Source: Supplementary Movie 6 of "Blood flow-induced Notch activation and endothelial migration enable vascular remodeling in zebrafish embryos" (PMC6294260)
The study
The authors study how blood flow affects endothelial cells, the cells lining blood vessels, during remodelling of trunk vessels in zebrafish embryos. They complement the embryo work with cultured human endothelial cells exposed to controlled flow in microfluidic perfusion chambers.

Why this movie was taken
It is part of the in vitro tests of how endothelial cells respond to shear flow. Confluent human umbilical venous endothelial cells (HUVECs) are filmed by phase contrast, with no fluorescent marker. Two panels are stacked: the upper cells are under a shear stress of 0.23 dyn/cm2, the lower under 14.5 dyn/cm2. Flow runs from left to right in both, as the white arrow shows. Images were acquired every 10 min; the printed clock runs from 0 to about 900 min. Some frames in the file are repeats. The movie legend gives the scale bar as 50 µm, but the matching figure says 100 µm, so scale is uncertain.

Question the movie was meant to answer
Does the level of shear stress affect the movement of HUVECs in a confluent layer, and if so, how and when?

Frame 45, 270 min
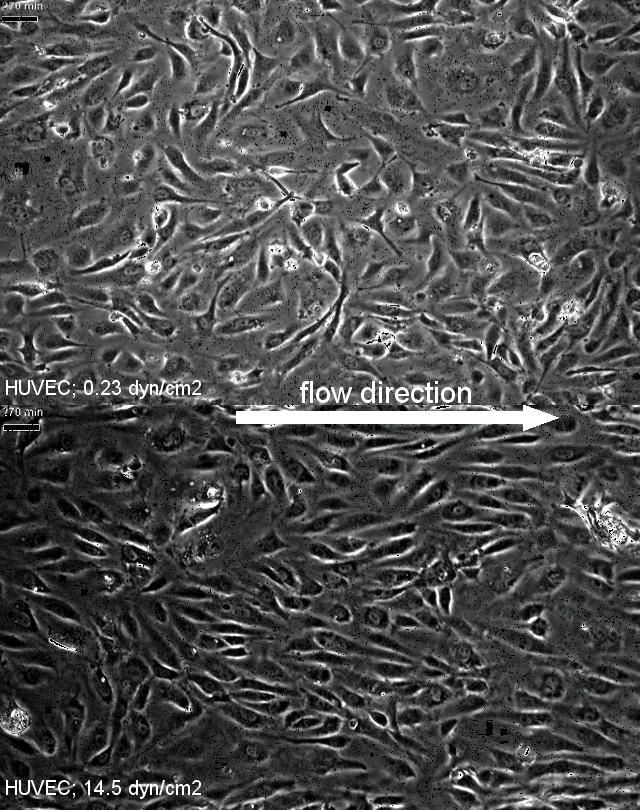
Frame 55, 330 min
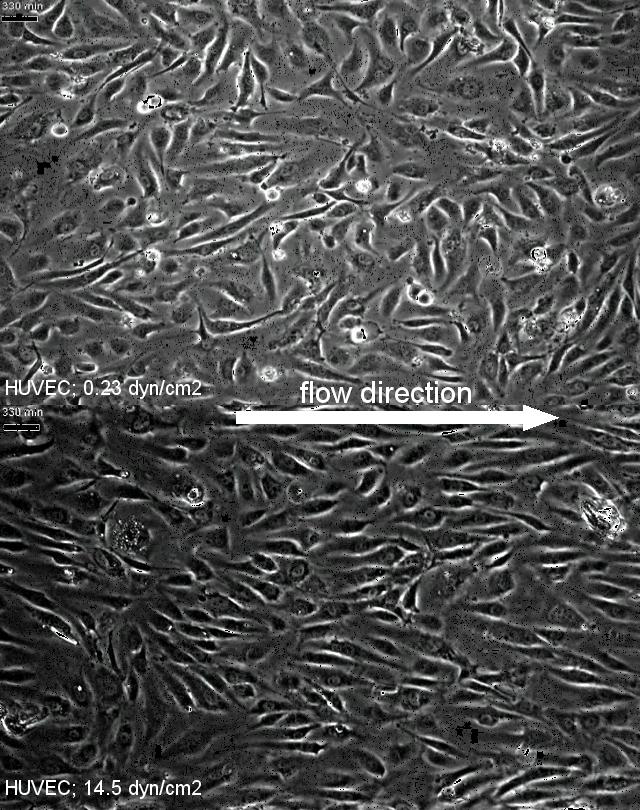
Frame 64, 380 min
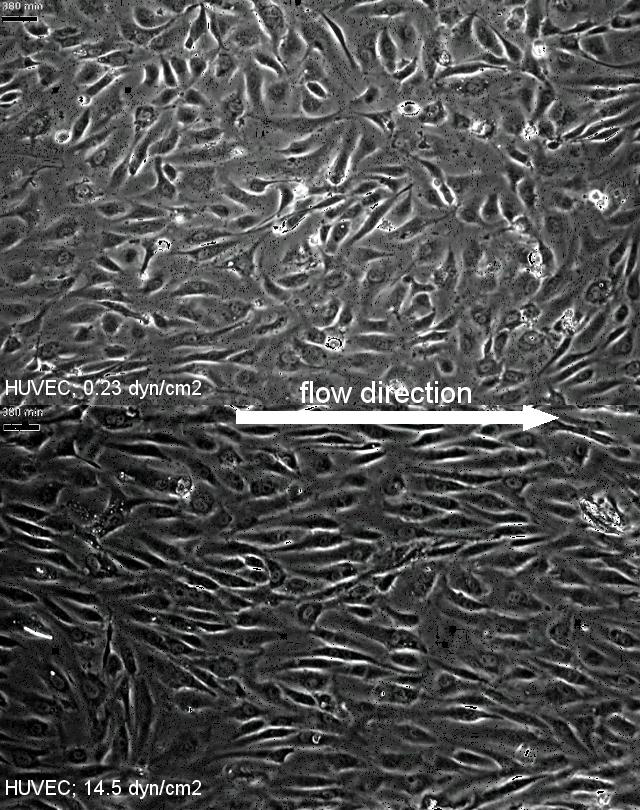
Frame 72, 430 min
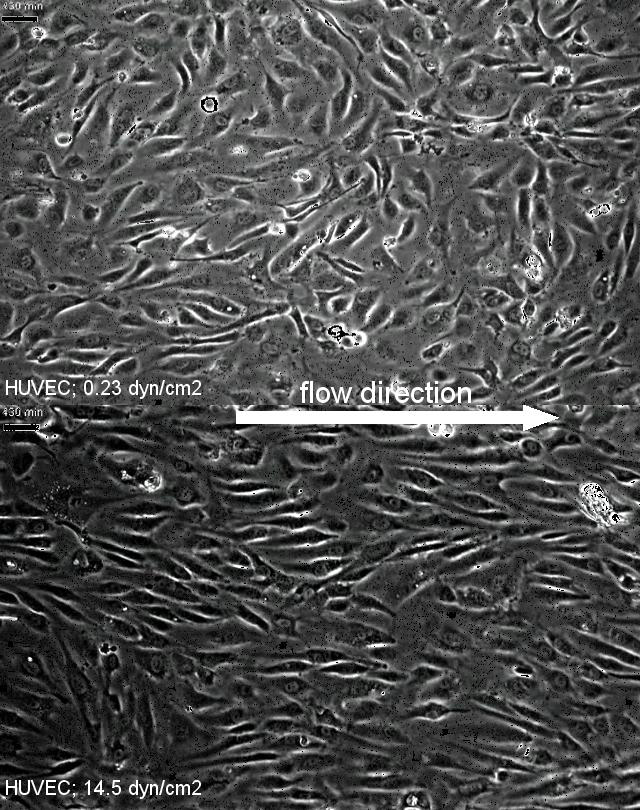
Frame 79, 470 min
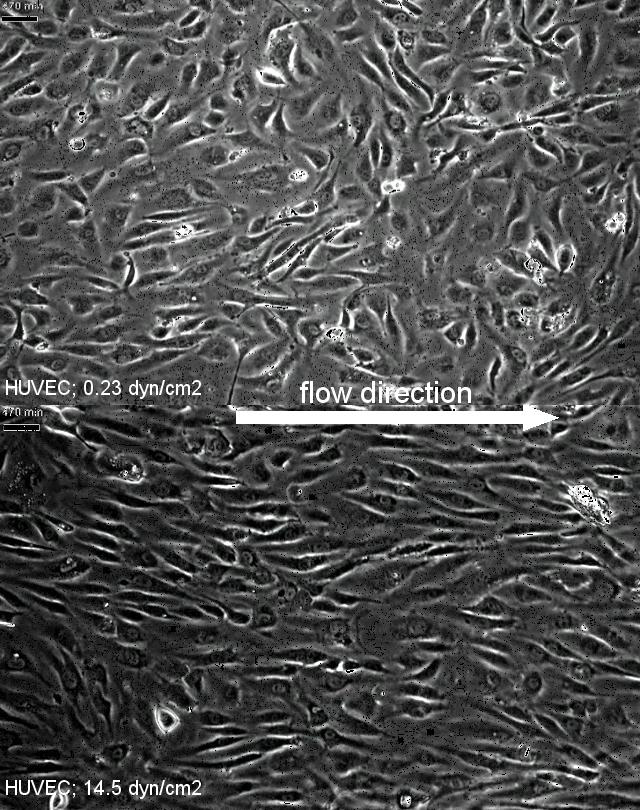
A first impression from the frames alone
Cells lying across the flow still migrate against it. Seen in the frames and earlier notes: spindles in this pocket stood steeply to the flow for hours, yet their region moved upstream at about three quarters of the pace elsewhere. They joined the common axis only by about 690 min. Inference: the cue that sets heading can act without flow-parallel shape, so polarity and elongation may be separate outputs of shear. An alternative is passive towing by aligned neighbours through junctions.

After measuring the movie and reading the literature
Cells lying across flow still creep upstream
In a sheet of vessel-lining cells under strong flow, one small group lying crosswise for hours still moved against the flow, more slowly than cells lined up with it, but the movies cannot tell whether these cells moved themselves or were carried by their neighbours.

What decides the interpretation could not be tested: this movie carries no polarity marker, and nothing uncouples the cells. The observation itself holds.

In the lower upstream corner of the strongly sheared layer, spindles stood steeply to the flow from before 270 min until about 600-700 min, while the rest of the sheet lay along it. Seven of seven nuclei tracked in this pocket moved upstream, so this is transport of cells and not of a pattern. Points steeper than 60 degrees moved at 1.70 px per 10 min, against 2.90 for aligned cells elsewhere; the pocket as a whole, tilted cells included, moved at 73% of that pace, the reader's figure. Stage drift is vertical only, and the weakly sheared panel has almost no net motion.

Two refinements. The steep zone stays roughly in place while cells pass through it, each crosswise for about two to four hours. And crosswise cells are slow, though with one pocket the case is modest (p=0.06); cell G and a cell in Movie 5 gained most ground while rounded or tilted.

Does heading therefore not need shape? In the narrow sense, yes: in this pocket, net upstream movement happened without a flow-parallel axis. Whether the cells drive it themselves is open. In Movie 5, three of four crosswise cells carried their microtubule centre upstream late on, but only two of four moved upstream, and one with upstream polarity drifted downstream. Outside the pocket, six of seven steep patch-windows at 90-360 min moved upstream, against 16 of 30 in the weak-flow panel; but they outran their aligned surroundings no more often than there (4 of 7 against 16 of 30), and one stood still. Late in the movie, speed falls as crosswise neighbours become more common, as towing of a coupled sheet could also give. I put a material contribution of own polarity at about 50% and pure towing or pushing at 40%.

The source paper reports mean upstream migration and simultaneous onset of polarity and migration, but the text and Fig. 3 as read never sort cells by long axis. The general principle is in print: perpendicular monolayers with upstream Golgi (PMC9165505), and separate control of orientation and polarity (PMC7960671). What is added is one live, transient pocket in an ordinary aligning HUVEC sheet, and its pace. The deciding test is Golgi or MTOC position, long axis and velocity per cell, with and without VE-cadherin blocked.

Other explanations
1. Passive towing or pushing by aligned neighbours as the sole cause: about 40%. For: confluent sheet; at 300-540 min speed falls from -2.90 to -1.33 px/10 min as the crosswise share of the neighbourhood rises; Movie 5 cell 2, with upstream MTOC, did not move upstream. Against: upstream MTOC in 3 of 4 crosswise cells; early patch. Not excluded.
2. Stage drift: under 3%. Drift is vertical; sideways motion ramps from near zero.
3. Pattern moving without cells: under 5%; nuclei were tracked. A reverse version is true: the steep zone stays at x 86-128 while cells pass leftwards through it.
4. Slowness due to chance or local density and not shape: about 40%; one pocket, p=0.06; density not measured.

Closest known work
Nearest: PMC9165505 (opened): endothelial monolayers align parallel at 1.4 Pa and perpendicular at 8 Pa, with the same upstream Golgi polarity; direction and intensity can be processed independently. Not observed in isolated cells. Differs: whole-sheet perpendicular state at supraphysiological shear; in the passages read, no velocity of crosswise cells inside an aligning sheet.
PMC7960671 (opened): VEGF-A plus high shear gives perpendicular cells polarised against flow; p38 inhibition impairs alignment, not polarity; concludes different mechanisms. End-point Golgi position, no tracking in the passages read.
PMC3798183 (opened): HUVECs over the same shear range (0.12-14.5 dyn/cm2) in a microfluidic device, upstream MTOC, alignment at high shear; not split by orientation in passages read.
PMC13731646 (opened): states earlier work found lymphatic endothelium migrating against flow and aligning perpendicular above a shear threshold. PMC7005002 (opened): perpendicular lymphatic cells under shear gradients, moving toward the constriction.
PMC4895482, PMC4798962: seen in search only.
Left as new: a live, transient crosswise pocket in a flow-aligning HUVEC sheet with its measured upstream pace.

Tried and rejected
First PIV attempt gave no output; rewritten with FFT. Stage drift as source of upstream motion: rejected. Moving pattern without moving nuclei: rejected. Early crosswise patches as proof against towing: withdrawn, since only one sizeable patch at 90-180 min shows it and the 0.23 panel gives the same rate of patches outrunning their ring (4 of 7 against 16 of 30). 'All crosswise patches move upstream': rejected; one at 180-270 min (x 540, y 680) was still at +0.08 while its ring moved at -2.54, and 4 of 7 in the first 90 min moved downstream or stood still. Upstream MTOC means upstream movement in crosswise cells: not upheld in Movie 5 cell 2. The velocity profile along x did not separate towing from own motion.

